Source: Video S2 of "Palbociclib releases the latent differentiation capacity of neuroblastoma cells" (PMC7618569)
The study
The authors treat human neuroblastoma cell lines with palbociclib (PB), an inhibitor of the cell-cycle kinases CDK4/6, and examine its effects on the cells by imaging, gene expression and chromatin analysis. Cyclin D-CDK4/6 phosphorylates RB, a tumour suppressor that blocks the step from G1 to S phase.

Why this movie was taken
It follows one line, IMR-32 (adrenergic type, MYCN amplified, CDK4/6 wild type), live during treatment. Two panels side by side, labelled in the frames: left, DMSO (vehicle control); right, PB (1 µM in the paper's cell culture work). Images are label-free and greyscale, with no fluorescent marker, from an Incucyte live-cell system. The methods give one image every 6 h for 5 days, stabilised and exported at 10 frames per second; a clock at the bottom right of each panel runs from 0 d to 5 d. Each field is about 1.75 x 1.29 mm; the scale bar is about 400 µm. Representative of three experiments.

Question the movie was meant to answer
Over five days, how do the number, shape, arrangement and survival of the cells compare between drug and vehicle?

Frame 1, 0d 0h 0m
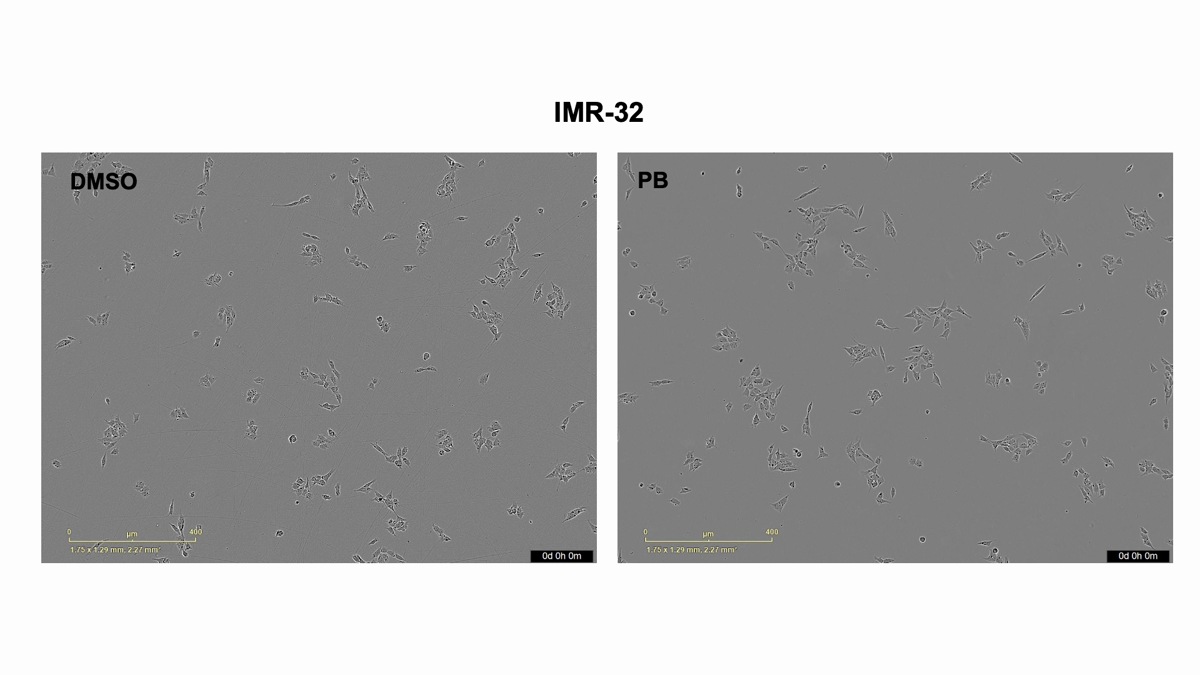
IMR-32 cells are neuroblastoma cells, arrested as immature sympathetic neuroblasts that keep dividing instead of maturing into neurons. Their amplified MYCN pushes them through G1, where cyclin D-CDK4/6 phosphorylates RB, freeing E2F to switch on S-phase genes. Palbociclib blocks that kinase step, so RB should stay active and hold cells in G1. The experiment asks what the cells do then: simply stop multiplying, die, or, as neuroblasts can in other settings when they leave the cycle, take on neuronal features such as long neurites.

At time zero both populations are sparse and much alike, so the drug has no visible effect yet. The cells are attached and mostly sit in small islands of a few to a dozen or so, probably from cell-cell adhesion and perhaps from daughters staying together after division, with wide bare substrate between. Most are small, angular or spindle-shaped, with short tapering ends; a few are more elongated, but no neurite network links the islands. Scattered rounded, refractile cells could be in mitosis, poorly attached or dying, which a single label-free frame cannot separate. The PB field seems to start with at least as many cells as DMSO, so a later shortfall there would not come from sparser seeding.

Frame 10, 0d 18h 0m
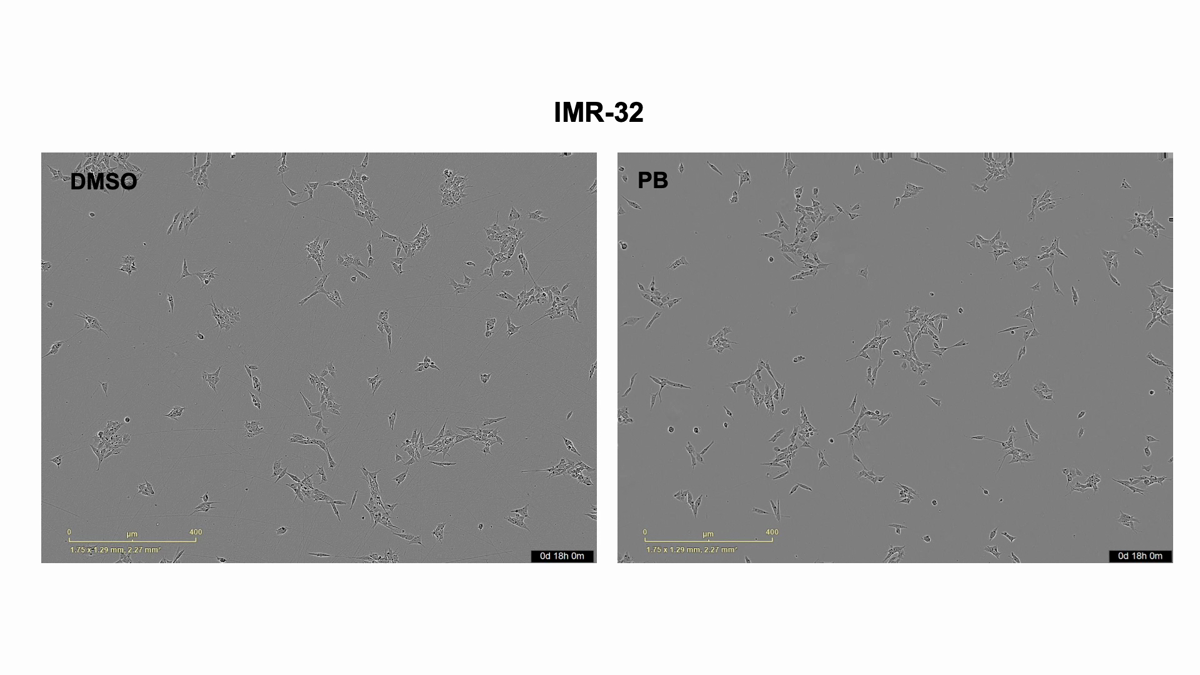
Both populations are still behaving mainly as motile, adhesive neuroblasts, and the drug has not yet clearly separated them. Islands change outline, stretch into chains and merge with neighbours from one 6-hour image to the next, so the cells are crawling and re-forming contacts. Sampling this sparse cannot follow individual cells or catch most divisions.

DMSO islands look somewhat fuller, consistent with early proliferation, though merging also enlarges them. PB cells show no obvious shortfall or wave of death. That fits a G1 block: palbociclib probably lowers RB phosphorylation within hours, but cells already committed to S phase can still finish dividing, so numbers should diverge only after about one cycle.

By 18 h some PB cells have thin processes reaching from islands or towards neighbours. These could be early neurites, but migrating cells also leave slender tails, and DMSO has elongated cells too. Only processes that persist and lengthen would support differentiation.

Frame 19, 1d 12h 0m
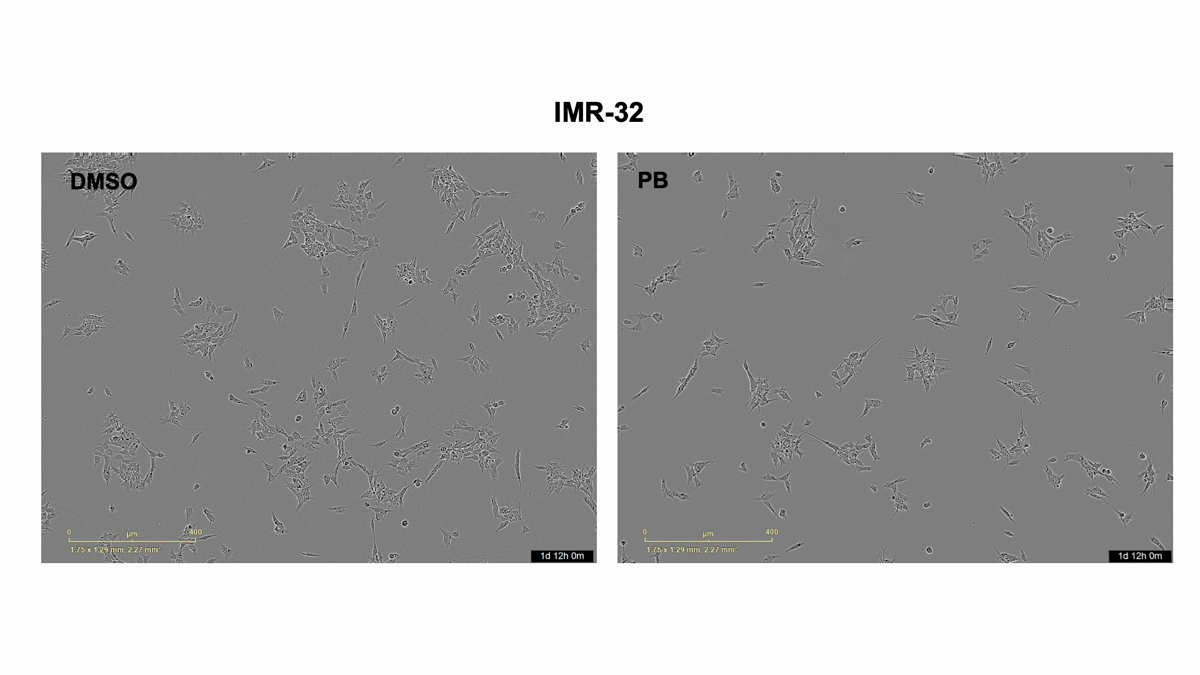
The two populations are now separating: DMSO cells keep multiplying, while PB cells have nearly stopped gaining numbers. Between 1d 0h and 1d 12h DMSO islands grow and join into broad, crowded patches, covering about 19% and then 26% of the field, more than movement and merging alone would give. PB cells gained ground for the first day, as already committed cells would, but then stay near 17% in small, separate islands. That timing suits a G1 block, with active RB probably withholding S-phase genes. PB shows no rise in rounded cells or debris, so slower division explains the gap better than widespread death, although detached cells could be missed.

PB islands are also drawing together and sending out straight, thin processes. One strand, about 100 µm long, joins two islands in the right half of the field and holds its course from 1d 0h to 1d 12h. That lasts longer than a trailing tail should, so it favours a neurite or a tether held at both ends. DMSO cells have slender extensions too, so differentiation remains probable rather than shown.

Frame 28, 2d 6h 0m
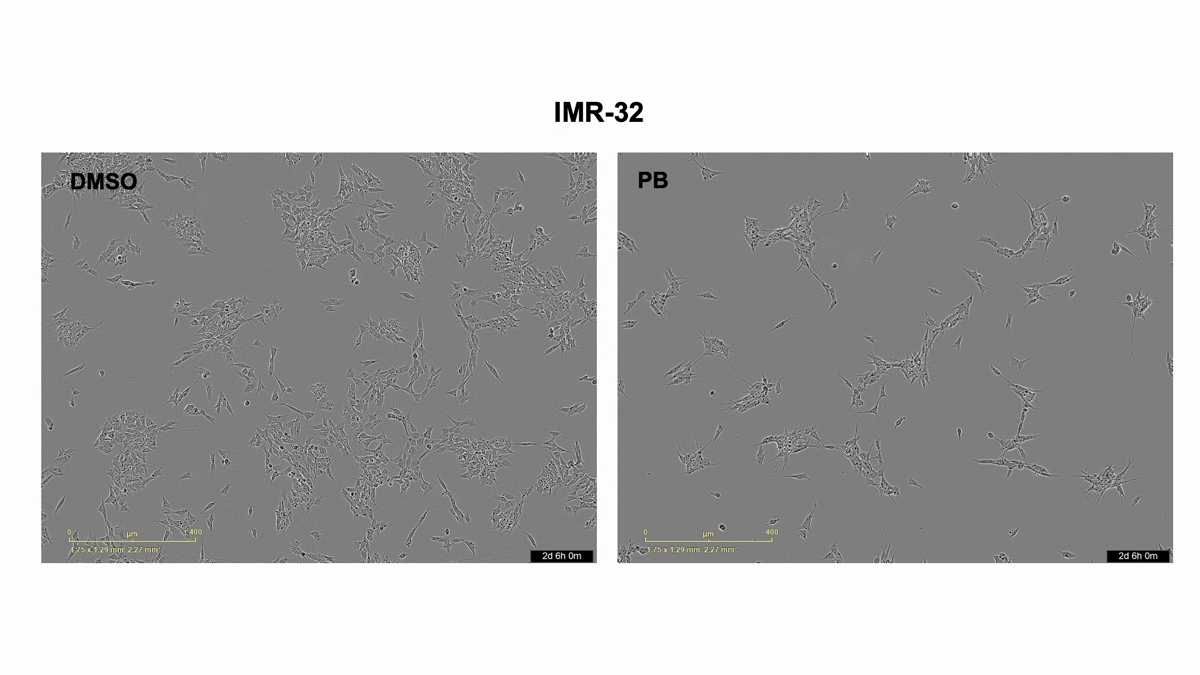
DMSO cells are still cycling, and PB cells remain close to arrest while reorganising what they have. In DMSO, islands thicken and daughters probably fill the gaps between them, so neighbouring patches fuse into broad, partly continuous sheets. PB cells show no comparable gain in covered area, as expected if RB keeps holding most of them in G1, and rounded cells remain few, so nothing suggests a wave of death.

The arrested cells are clearly not immobile. Between 1d 18h and 2d 6h, separate PB islands stretch, meet and join into narrow chains, including a long one across the middle of the field. Migration and adhesion can explain this without new cells. The thin strand between the two right-hand islands shows one way it may happen: it is still there at 1d 18h, the islands have closed up along its line by 2d 0h, and at 2d 6h a file of cells occupies it. Such strands may therefore pull islands together or guide crawling cells. A new fine strand now joins two islands on the left, and another process hangs well clear of its island. DMSO cells also form chains, and differentiation remains unproven.

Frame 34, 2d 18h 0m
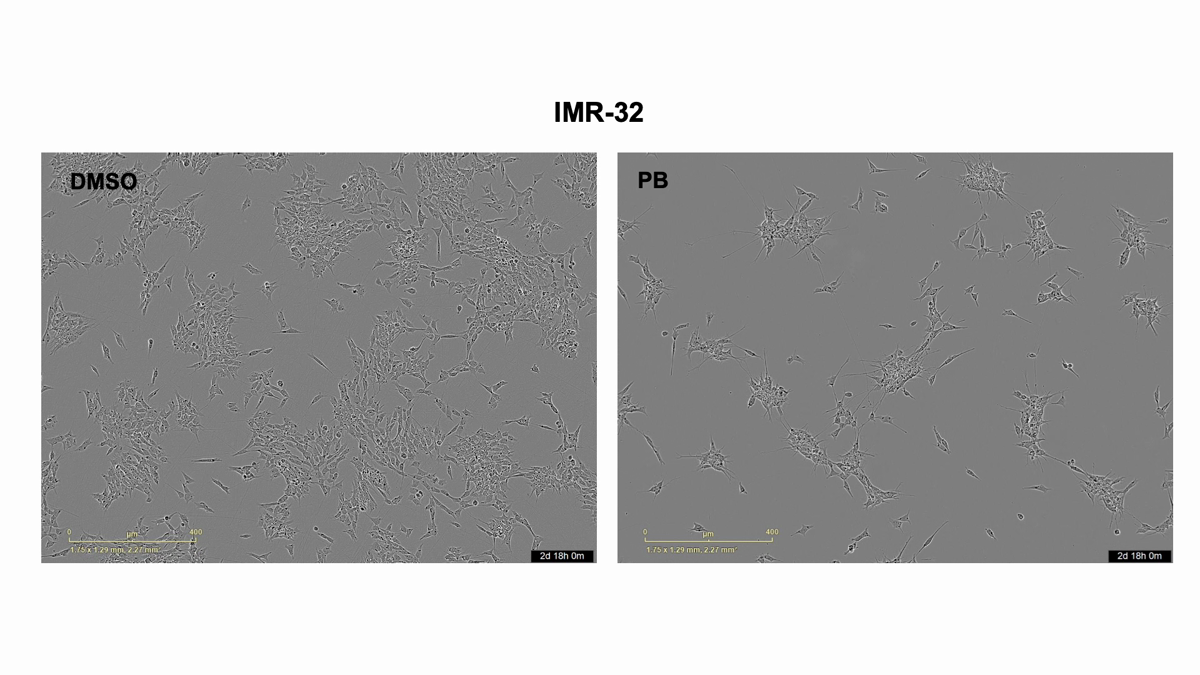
PB cells stay in their low-proliferation state, and adhesion and contractility now seem to outweigh spreading. The long chain across the middle of the field persists to 2d 12h, then by 2d 18h much of it has gathered into a compact cluster with a thinner tail of cells. The chains were therefore transient arrangements of moving cells, not a stable network. Other islands have also become tight and star-shaped, with fine processes radiating over bare substrate. Some processes from the central cluster reach about 100 µm or more, which fits neurite outgrowth, but cells pulled into a cluster can also leave such extensions as retraction fibres or tails.

DMSO cells keep adding to broad sheets, where many now lie side by side as aligned spindles, probably through crowding and contact guidance. Rounded cells among them may include mitoses. PB covers far less area and shows no surge of debris, so arrest still explains the gap better than death. Compaction, however, makes area underestimate PB cell number.

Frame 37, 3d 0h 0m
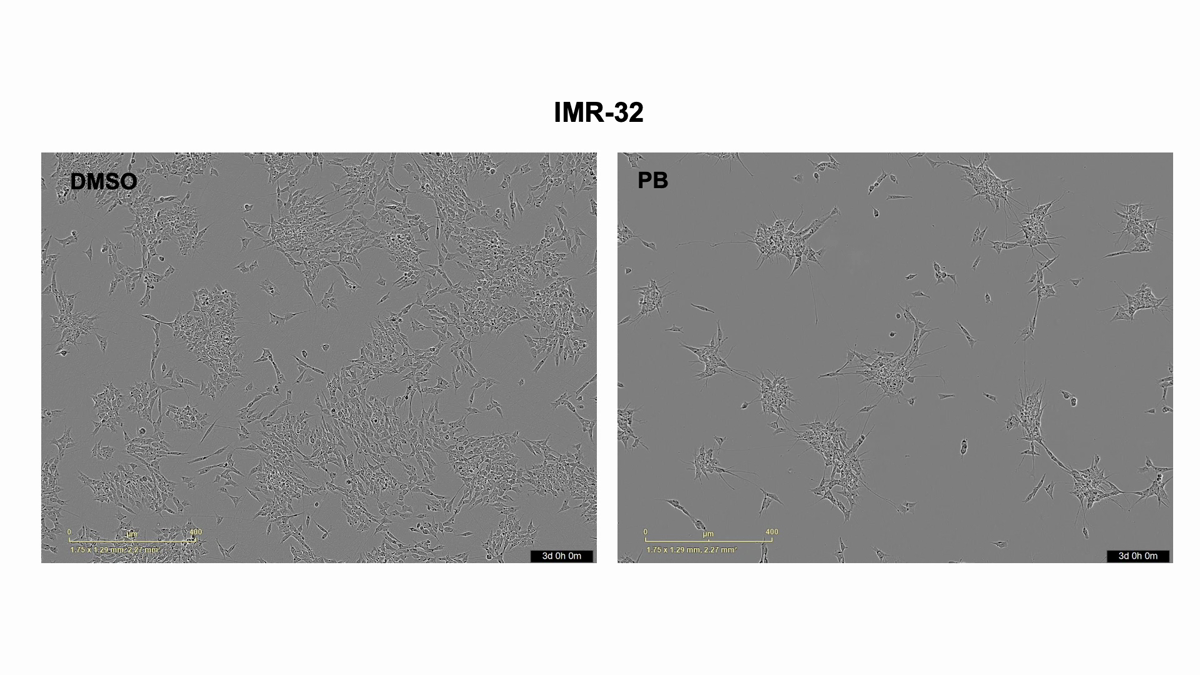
DMSO cells are still multiplying and knitting their patches together. The gap between the two large lower-central patches has closed within 6 h, leaving one broad sheet of mostly parallel spindle cells. Spreading and migration must help close it this fast, but the long rise in crowded area still needs cell division. Some neighbouring patches stay compact and separate, so the culture is not yet confluent.

PB cells show no matching expansion, consistent with continued G1 arrest, and only scattered cells are rounded, so heavy death remains unlikely. Their adhesion and pulling continue: the elongated lower-central group shortens into a broader cluster, while the central cluster keeps its tail of cells. Two islands on the left stay joined by thin, straight strands, a link seen in every image since 2d 6h, and the lower-right pair stays linked too. Such long-lived links could be neurites under tension, tethers or tracks for stretched, migrating cells. The central cluster also puts out a thin rightward process of about 110 µm over bare substrate, with a kinked end. That end is not pulled straight between two anchors, which suits outgrowth better than a tether, but differentiation is still unproven.

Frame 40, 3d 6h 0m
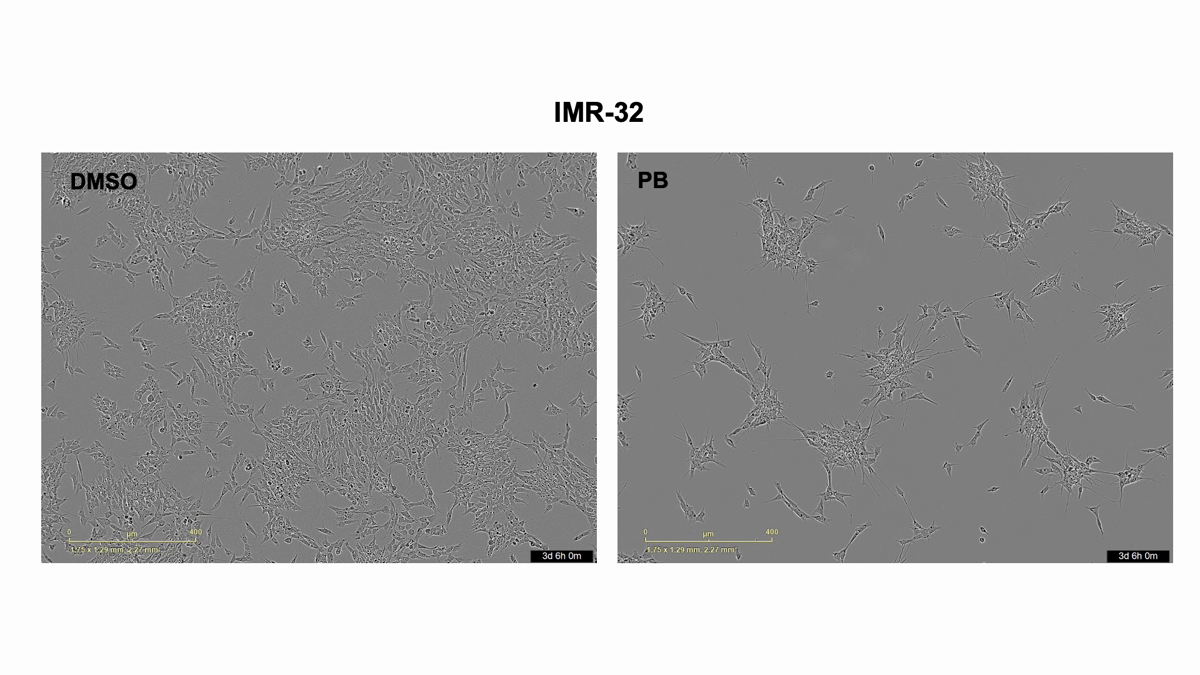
PB cells remain in low-proliferation mode, but their islands are pulling on one another and exchanging neighbours. The two left islands, joined at 3d 0h by thin strands, are now linked by a thicker chain of cells. The lower-right pair has also drawn closer, with cells filling the space between. Such bridges probably act as adhesive tethers or tracks for contraction and crawling, whether or not they are neurites. Joining is not one-way: the tail of the central cluster has loosened into a small group, still connected by fine strands. That cluster now bears several long, thin processes, which strengthens the impression of neurite-like outgrowth, but cells separating under tension could draw out similar strands.

PB cells do gain some ground here, from about 20% to 23% of the field. Flattening, cells moving in from outside, enlargement or some residual division could each do this; in other cell types, CDK4/6-inhibited cells go on growing in size while arrested (PMC10912267). DMSO cells fill far more space, with the upper patches more continuous and the lower-left ones denser, although bare areas persist. Scattered rounded cells cannot be assigned to mitosis or death. Mostly sustained G1 arrest remains the best explanation.

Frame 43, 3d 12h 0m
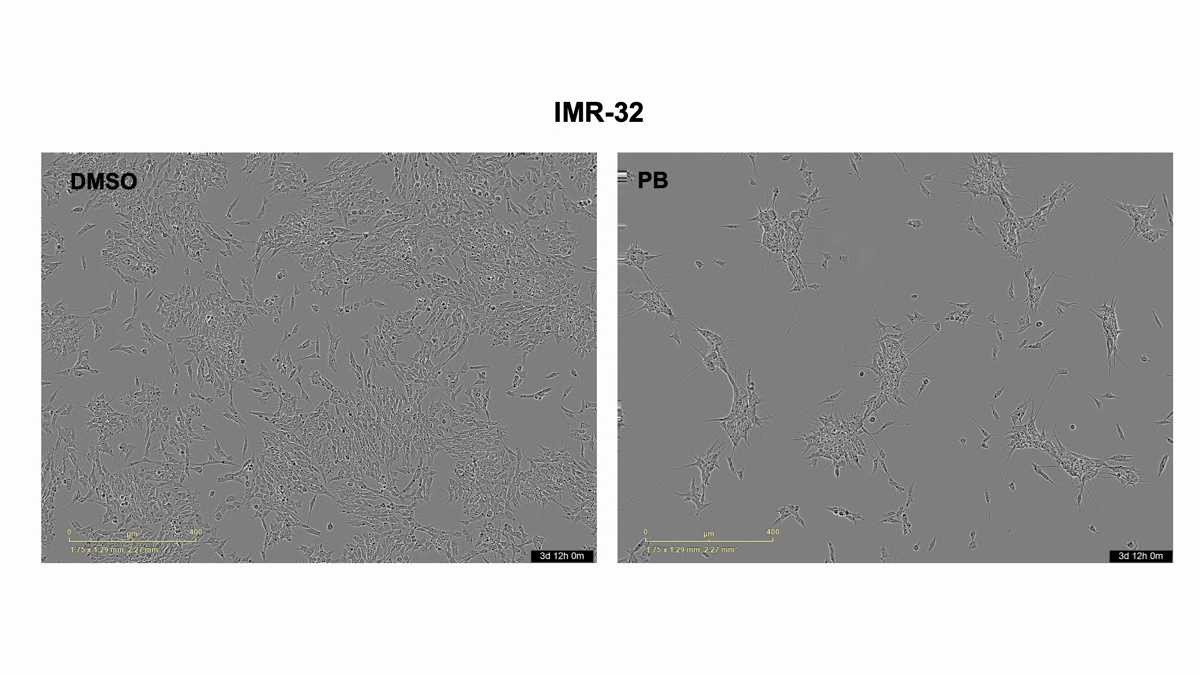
PB cells keep rearranging without clearly increasing in number, and their clusters now merge into longer cords. The central cluster has narrowed and joined the large island below it through a neck of cells. Its fan of processes has thinned but not vanished: one of about 100 µm still points outward, and a strand still ties it to the small group that loosened from it by 3d 6h. The lower-right pair has become a nearly continuous band, and processes well over 100 µm long extend from it. One below it is slender, beaded and curving over bare substrate, which suits a neurite better than a taut tether. One above it instead bends at a spindle-shaped cell body, so single stretched cells make some of these links. Adhesion plus contraction probably drives the merging, with G1 arrest sustained.

DMSO cells close the gap between the lower-central sheet and its right-hand neighbour, consistent with continued division plus spreading. Their contacts are also reversible: an upper-left cell bridge has parted. PB still shows no marked loss or surge of debris.

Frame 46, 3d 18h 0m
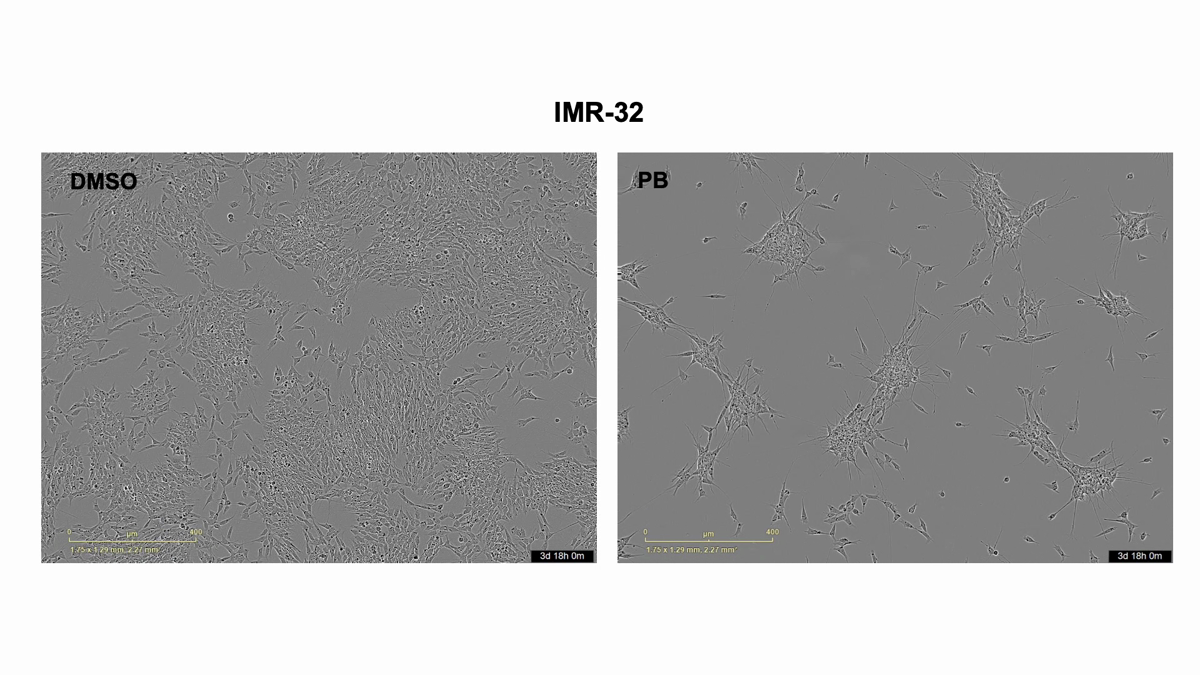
PB cells stay in low-proliferation mode while contraction and adhesion gather their cords into denser nodes. The upper-left island pulls in its trailing tail and becomes a compact mass, the elongated island near the right edge shortens into a star, and the two upper-right clusters fuse more broadly. The neck joining the central cluster to the island below also thickens, so that junction has lasted 6 h. The lower-right band instead draws into two clusters linked by a narrower bridge, as expected if cells pull towards competing centres.

Fine, straight processes now radiate from most clusters, including compact ones, which makes retraction tails a weaker general explanation and supports neurite-like outgrowth. The curving processes seen at 3d 12h cannot be matched here, but a straight strand of roughly 150–200 µm has joined the lower-right clusters to small cell groups above them in every image since 3d 0h. Links held at both ends thus seem to outlast free-ended ones, as they would if attachment or tension stabilises them.

DMSO cells further connect the upper-left and middle-left patches, consistent with continuing division and migration. PB shows no comparable expansion or surge of debris, so sustained arrest still fits better than death.

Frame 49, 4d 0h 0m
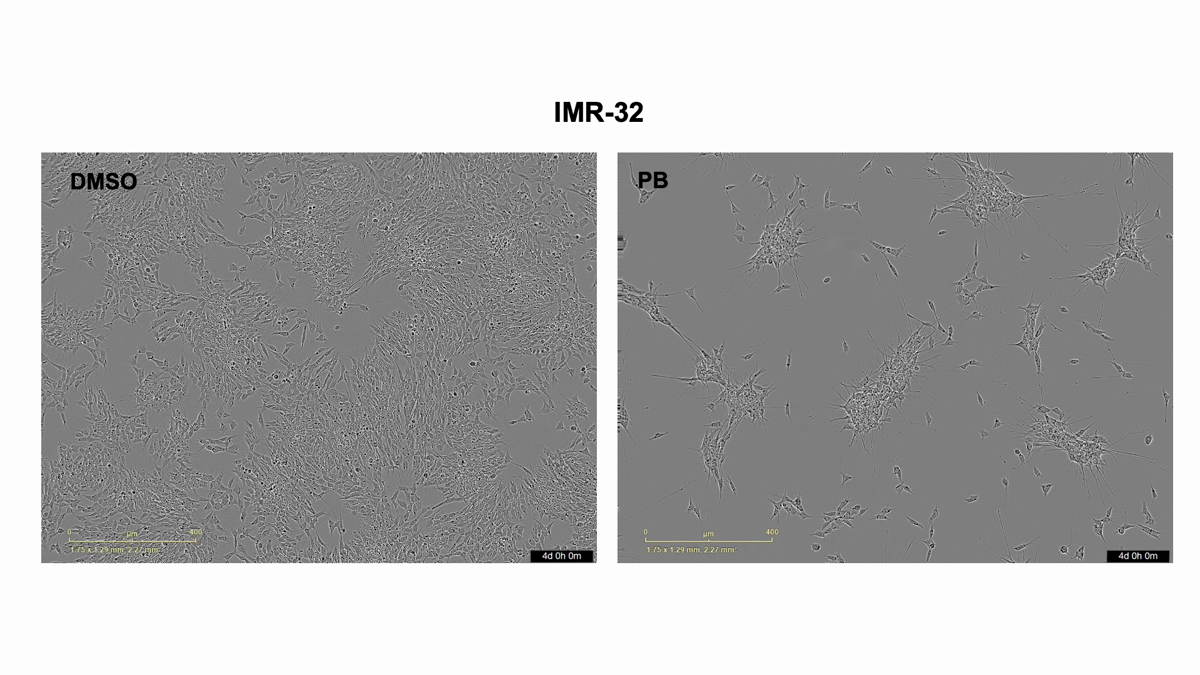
PB cells continue to consolidate: contraction and adhesion now fuse linked clusters into single masses. The central cluster and the island below it have lost their neck and form one thick cord. The lower-right pair has also drawn together into one compact body, so the competing pull I suggested at 3d 18h was at most a passing stage. Near the right edge, two separate islands have made contact. Merging needs no new cells, so this remains compatible with sustained G1 arrest.

Fine processes still fringe most PB clusters, some from the lower-right mass reaching roughly 200 µm. Those trailing below may partly be retraction fibres, because that end of the pair moved upward, but others extend in other directions, which favours neurite-like outgrowth without proving it.

DMSO cells join the lower-central sheet more broadly to the upper-right one, consistent with continued division and spreading, although gaps persist. PB shows no marked loss or surge of debris.

